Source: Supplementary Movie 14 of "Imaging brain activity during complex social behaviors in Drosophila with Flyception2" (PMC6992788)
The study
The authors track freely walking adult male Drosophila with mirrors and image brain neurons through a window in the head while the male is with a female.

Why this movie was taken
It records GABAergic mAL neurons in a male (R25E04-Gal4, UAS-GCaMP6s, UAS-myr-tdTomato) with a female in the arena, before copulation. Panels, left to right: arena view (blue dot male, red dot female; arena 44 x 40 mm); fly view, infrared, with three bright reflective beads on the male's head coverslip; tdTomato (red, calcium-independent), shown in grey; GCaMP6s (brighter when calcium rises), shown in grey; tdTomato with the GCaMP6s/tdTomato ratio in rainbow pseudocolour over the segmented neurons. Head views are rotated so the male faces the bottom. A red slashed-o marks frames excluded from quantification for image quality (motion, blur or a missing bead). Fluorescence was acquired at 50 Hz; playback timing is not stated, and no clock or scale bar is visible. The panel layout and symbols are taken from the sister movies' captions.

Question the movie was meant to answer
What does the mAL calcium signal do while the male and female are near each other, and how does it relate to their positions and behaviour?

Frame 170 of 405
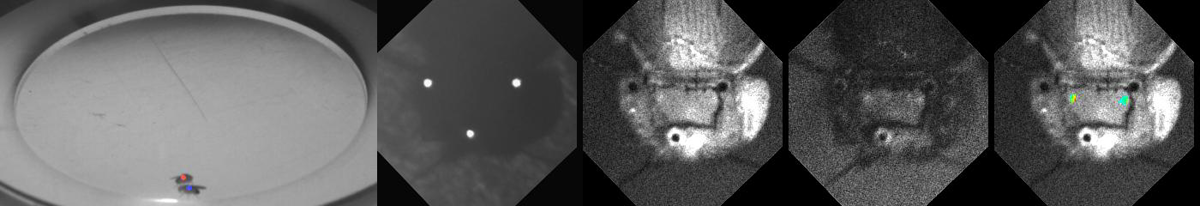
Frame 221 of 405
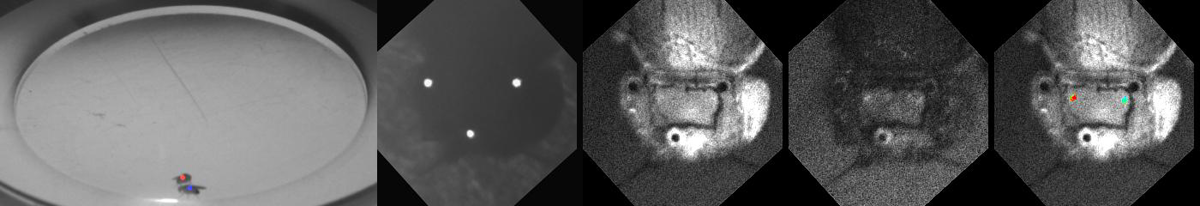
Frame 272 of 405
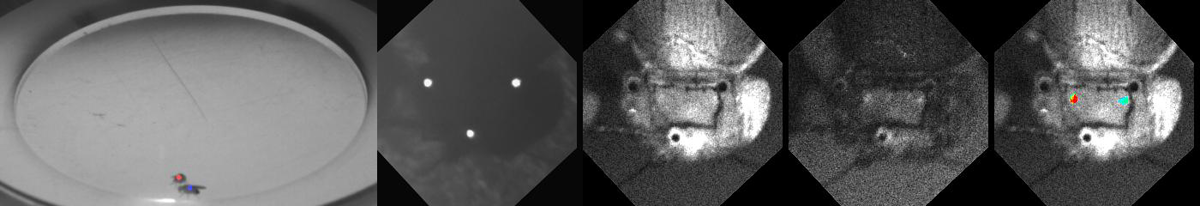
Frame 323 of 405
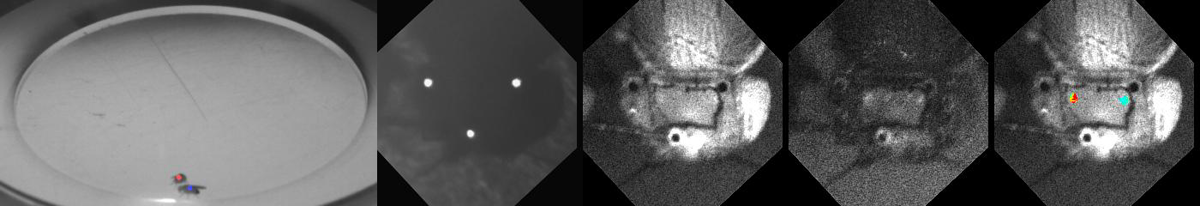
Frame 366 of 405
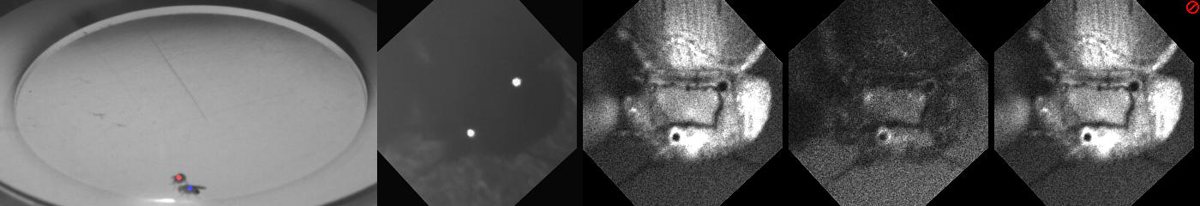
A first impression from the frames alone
MAL elevation persists for several seconds after the approach, while the female retreats and repositions. Seen: the ratio stays in the upper range through the female's slide alongside, her backing off (about frames 205-260), a still period, and her step past his head. GCaMP6s edges up rather than decaying. Known: GCaMP6s should fade within seconds if firing stops. Inference (at the likely 50 Hz spacing): firing is sustained or repeatedly renewed, either by continuing contact or by a persistent state of the inhibitory circuit that outlasts the stimulus. Persistent activity is usually discussed for the courtship-promoting neurons, so a lasting state in their inhibitor would be notable.

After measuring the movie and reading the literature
MAL signal stays high, cause not shown
In one clip of a resting male fly, courtship-suppressing neurons brighten as a female draws alongside and stay bright for the remaining 4.6 seconds, a trace the authors already plot; she never moves more than about 3 mm away, and another clip, apparently of the same male, shows the same region brightening with her 22 mm away, so what sustains it is unknown.

What cannot be tested comes first. Showing that mAL activity outlasts its stimulus needs a period without the female and scored contacts. Movie 14 has neither: she stays within about 3.1 mm throughout the window, and close-ups show only faint leg-like streaks.

mAL neurons are GABAergic cells that inhibit P1, the male's courtship-command neurons. In this one event the mAL region on the female's side brightens as she draws alongside and stays bright for 4.6 s. The overlay index goes from about 0.4 to 0.67 and stays at 0.67-0.72, and the background-subtracted green/red ratio goes from 0.93 to 1.30 and ends at 1.42. That is real. The further 'edging up' is weaker. tdTomato rises with the green (correlation 0.80), the overlay slope is zero, one null disc drifts up, and the early rise overlaps refocusing. The opposite side falls in overlay and raw green, but not clearly in ratio.

The cause is open. Continuing drive from a nearby female is the leading account (about 50%), and fits published responses of mAL to leg pheromone cells. Measurements against it came from the other movies. In Movie 17, apparently the same male after mating, the pair part at about 2 s, yet the image-left region rises from 29 to 55 between 8 and 14 s in fairly stable focus with the female about 22 mm away. In Movie 15 one side rises while she is still about 12.8 mm off, and in Movie 16 the signal is often low at 3-5 mm. Image-left is also the brighter region in Movies 13, 14 and 17, so 'her side' may be a fixed asymmetry. Spontaneous or behavioural-state activity (about 25%) and a persistent state (about 12%) therefore remain. The paper itself reports activity in lone males.

A held rise appears in 2 of 4 other mAL movies, only one of them with the female near. Evidence that the method can show a fall is limited to Movies 15 and 17; Movie 16's colour fall is not matched in raw green.

The paper already plots this recording: Fig. 3b shows the right hemisphere rising and holding at about 130-150%, with the female on the right and close. In Fig. 3c the nine-trial mean peaks near 1.5 s and then declines, so this plateau is not typical. Supplementary Fig. 11 was not available.

Verdict: true, already plotted, cause undecided. Recordings that span many partings, in several males, would decide it.

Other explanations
1) Self-generated or behavioural-state activity unrelated to a current female cue (for example rest): about 25%. For: paper states mAL is active in naive males; M17 and M15 rises with her far away; male is still in M14 and during the M17 rise. Against: in M14 the rise accompanies her approach, but that is one event.
2) Persistent state outlasting an encounter: about 12%. For: M17 is high 6-12 s after the encounter. Against: M17 was not seen high in between: at 2-5 s it was low, but in blurred frames (sharpness 3.3-3.6), so a continuous hold is neither shown nor excluded; it is after copulation, she remains visible, and M14 has no stimulus-free time.
3) Drift, focus or scattered light: about 8% as main cause of M14's plateau. For: tdTomato correlates with green at 0.80, null2 drifts up, and raw green in the GFP control varies 16-37 with focus. Against: ratio still rises, sharpness flat after frame 80, one null disc flat, GFP overlay flat.
4) Slow GCaMP6s decay after a brief drive: about 5%. Against: no decay for 4.6 s. Evidence that falls are visible is limited: M15 image-right, g/r 0.95 to 0.54 over about 3 s with few valid frames; M17, 55 to 39 in 3 s; M16's colour fall is NOT matched by raw green (16, 15, 18 at 6-8 s).

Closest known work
PMC6992788 (opened; source): plots the same trace, Fig. 3b. Only the word 'persistence' is missing.
PMC4695383, Kallman 2015 (opened): nearest outside paper. Same: mAL calcium rises when leg F or M pheromone cells are stimulated, and mAL inhibits P1. Differs: artificial stimulation, not a free female; I saw no decay times. It describes Clowney 2015 (mAL responds to male and female abdomens), which I did not open.
PMC11540906 (opened by keyword): P1 tuning across species; no mAL persistence passage returned.
PMC11604218 (opened by keyword): hr38 mapping; no mAL passage returned.
PMC4749567 and PMC5800849 (abstracts only): persistent states in P1-driven behaviour and in aSP13, other cells.
Left as new from Movie 14: nothing beyond the published plot.

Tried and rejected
Repeated frames: none. Focus as cause of the plateau: rejected after about frame 80, accepted as contributor before. 'Green creep is pure calcium': not kept, tdTomato shares it and the overlay is flat. 'Far side clearly declines': narrowed, its ratio slope spans zero. 'Movie 16 proves decay is visible': withdrawn, raw green does not fall. 'Contact drive at 80%': lowered after Movies 15 and 17. 'Activity is on her side because she is there': not kept. My earlier reading that Fig. 3c stays raised for many seconds: corrected, the mean declines. Off-rate fit in Movie 14: impossible, she does not leave.

